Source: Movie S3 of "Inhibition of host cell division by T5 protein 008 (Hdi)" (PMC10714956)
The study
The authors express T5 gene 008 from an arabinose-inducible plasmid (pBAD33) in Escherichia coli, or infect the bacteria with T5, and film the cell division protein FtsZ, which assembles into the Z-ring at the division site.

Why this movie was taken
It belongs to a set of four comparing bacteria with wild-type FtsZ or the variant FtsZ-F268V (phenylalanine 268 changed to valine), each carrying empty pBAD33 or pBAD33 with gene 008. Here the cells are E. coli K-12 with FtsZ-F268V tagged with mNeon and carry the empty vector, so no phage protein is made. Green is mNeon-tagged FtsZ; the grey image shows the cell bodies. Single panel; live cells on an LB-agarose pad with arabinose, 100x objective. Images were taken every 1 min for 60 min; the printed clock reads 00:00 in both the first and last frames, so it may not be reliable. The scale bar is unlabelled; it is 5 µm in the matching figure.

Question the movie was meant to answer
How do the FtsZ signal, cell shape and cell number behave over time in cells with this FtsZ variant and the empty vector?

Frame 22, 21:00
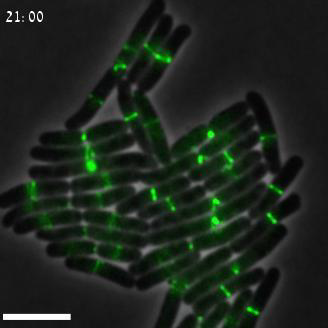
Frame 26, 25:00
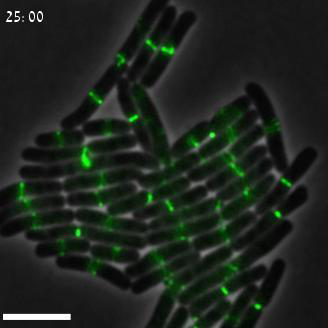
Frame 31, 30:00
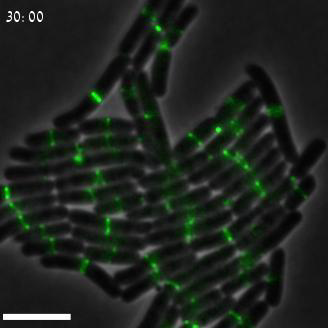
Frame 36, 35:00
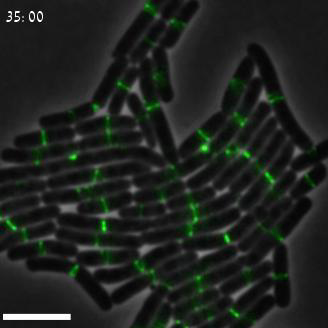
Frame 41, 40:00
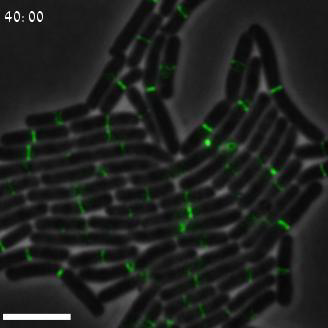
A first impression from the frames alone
A compact FtsZ spot outlives septum closure, appears to jump about 2 µm within one minute, and persists to the end. Seen: around 20:00-21:00 a loose, loop-like assembly shrinks to a spot, as closing rings do, but this one does not fade in 2-3 minutes. It stays beside new daughter bands. Between 30:00 and 32:00 it disappears from the old site and an equally bright spot appears about 2 µm away, while nearby bands keep their places. A spot stays in this area through a neighbouring division and cell swing. The adjacent rod's irregular assembly shrank at about the same time and was lost by 24:00, so persistence is not general. Inference: it could be a detached, non-exchanging FtsZ aggregate released from the closed septum, or a tiny FtsZ-rich cell fragment squeezed between cells. A shift this fast fits release of a tethered or wedged body better than ring remodelling.

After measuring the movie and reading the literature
Division-protein speck left in gap between bacteria
In one division in this movie, a bright speck of the division protein FtsZ was left at the junction of the two new cells, seemed to slide 2 micrometres along the narrow gap between cells in one minute as that gap closed, and was still visible when filming ended about half an hour later.

What cannot be tested comes first. There is no membrane dye, z-stack, FRAP or sub-minute sampling, so the identity of the spot across its shift, its make-up and any role of the F268V variant stay open. The full event was seen once.

A Z-ring normally tightens, vanishes as the septum closes and returns its FtsZ to the daughters. In the uppermost rod of this colony a thick, loop-like assembly shrinks between 13:00 and 22:00, yet leaves a compact spot where the two new poles meet.

The clue is in the grey image. After closure the spot no longer lies over dark cytoplasm but at the end of a phase-bright slit between two rows of cells. None of 474 other foci of similar brightness and roundness lies on such bright ground, although the spot's own late values, from frame 49, are less distinctive. The green peak sits on the bright ridge to within 1-2 pixels. Between 29:00 and 32:00 the slit darkens from 101 to 46 grey levels. In the last of those minutes the spot vanishes at one end and a similar one appears at the other, 2.0 µm away, with no frame shift. It then stays until the last frame. A small body squeezed along a closing gap fits best; an aggregate sliding inside a cell edge is the main rival.

The first reader's 'released wedged body' is thus supported over ring remodelling. 'Non-exchanging' is not: clipping makes the fading comparison unusable.

Is it more than one oddity? S4, the second F268V movie, has four bodies lasting at least 10 minutes; two of them persist to the end, one fades by about frame 45 and one is compact only in frames 17-29. They fail the strict grey test, so their position between cells is judged by eye and only partly supported locally. S1, wild type, has none in 60 minutes. Over the same first 21 minutes, however, the difference is small: 0, 1 and 2 tracks in the three F268V movies against 0 and 0 in wild type, and one wild-type track at a looser setting. With one colony per condition, a link to F268V is a lead, not a finding.

The paper calls these divisions normal and does not mention the spot, though Fig. 3 shows this field. Ejection of protein aggregates in minicells is known (PMC6147132). What remains as new is FtsZ itself left behind at a mid-cell septum, in one event.

Decisive test: membrane dye, z-stacks and FRAP on such spots, and counts in several wild-type and F268V colonies.

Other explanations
1. Intracellular aggregate or polar FtsZ cluster sliding along the edge of the second-row cell to its pole (about 22%). For: destination is close to that cell's pole; grey under the spot is less distinctive after frame 49; no extracellular marker. Against: phase gap-like at both ends, spot centred on the bright ridge, shift coincides with gap closure.
2. First spot disassembled and an unrelated ring or end-on ring formed 2 µm away (about 9%). For: 1-min sampling; destination touches a neighbouring ring end; integrated signal is about 25% higher after; abrupt starts and ends are common in the tracker (100 and 129 in S3, a check, cause not sorted individually). Against: loss and gain at two ends of one channel in one interval; no constriction over 28 min. A nearby hollow ring (frames 38-45) shrinks and fades in about 7 min.
3. Display or registration artefact (about 4%). Clipping and compression do lift grey under green, but 0 of 474 matched foci reach this level; no frame shift or splice at 32-33.
4. Ordinary septal FtsZ lingering briefly at a new pole: explains neither 37 min nor the shift.
5. For the between-movie difference: colony, focus, contrast or brightness differences rather than F268V. Not excluded, one colony per condition.

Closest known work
Nearest: PMC6147132 (passages opened). E. coli delta-minC minicells capture and eject IbpA-tagged protein aggregates in time-lapse. Same: a fluorescent focus leaves the cell in a division-derived fragment. Left as new: the cargo is FtsZ itself, from a normal mid-cell septum, and the body is displaced as the gap between cells closes; seen once.
PMC10900627 (passages opened): minicells carry fluorescent nanoparticles out of min mutants; different cargo.
PMC5256927 (passages opened): Z-ring FRAP about 70% slower without functional ClpXP, slow rings with min deletion or low-GTPase FtsZ; nothing on post-septation spots in those passages.
PMC11938149 (passages opened): MinC-FtsZ interaction, minicell frequency 16.1% without minC against 1.0% complemented; no F268 passage returned.
PMC3618327 (search opening only): Min-resistant B. subtilis FtsZ mutants.
Searches 16, 17, 21-23, 27-29, 34 found no report of FtsZ left between daughters; only open PMC titles and abstracts were searchable, so this is weak evidence of absence.

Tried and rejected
1. 'Does not bleach while the field fades': rejected, green is clipped over bright grey and the display has a dark cut-off.
2. Phase-bright focus detectors across movies: absolute threshold gave 20 hits in S7 and 6 in S1, whose grey is brighter; the S1 examples viewed were rings beside gaps. Normalised version too loose.
3. Compactness-duration test: full length, >=6 min segments 8 (S3), 10 (S4), 1 (S1), 0 (S6), 5 (S7); >=10 min 2, 5, 0, 0, 0. The 5 in S4 are 4 bodies, one being tracked twice.
4. Matched test, first 21 min, 1-min sampling, three thresholds. Middle threshold, >=10 min: S3 0, S4 1, S7 2; S1 0, S6 0. >=6 min: S3 5, S4 3, S7 6; S1 0, S6 2. Loosest, >=10 min: S3 1, S4 3, S7 2; S1 0, S6 1. Strictest: 0 everywhere. Same direction but small numbers, and it shows WT is not free of 6-10 min spots. Over 60 min at the loosest setting: S3 3, S4 8, S1 0.
5. Left-hand S3 cluster shrinks to a spot and fades by about frame 40.
6. No dark minicell body resolved around the spot; compression limits this.

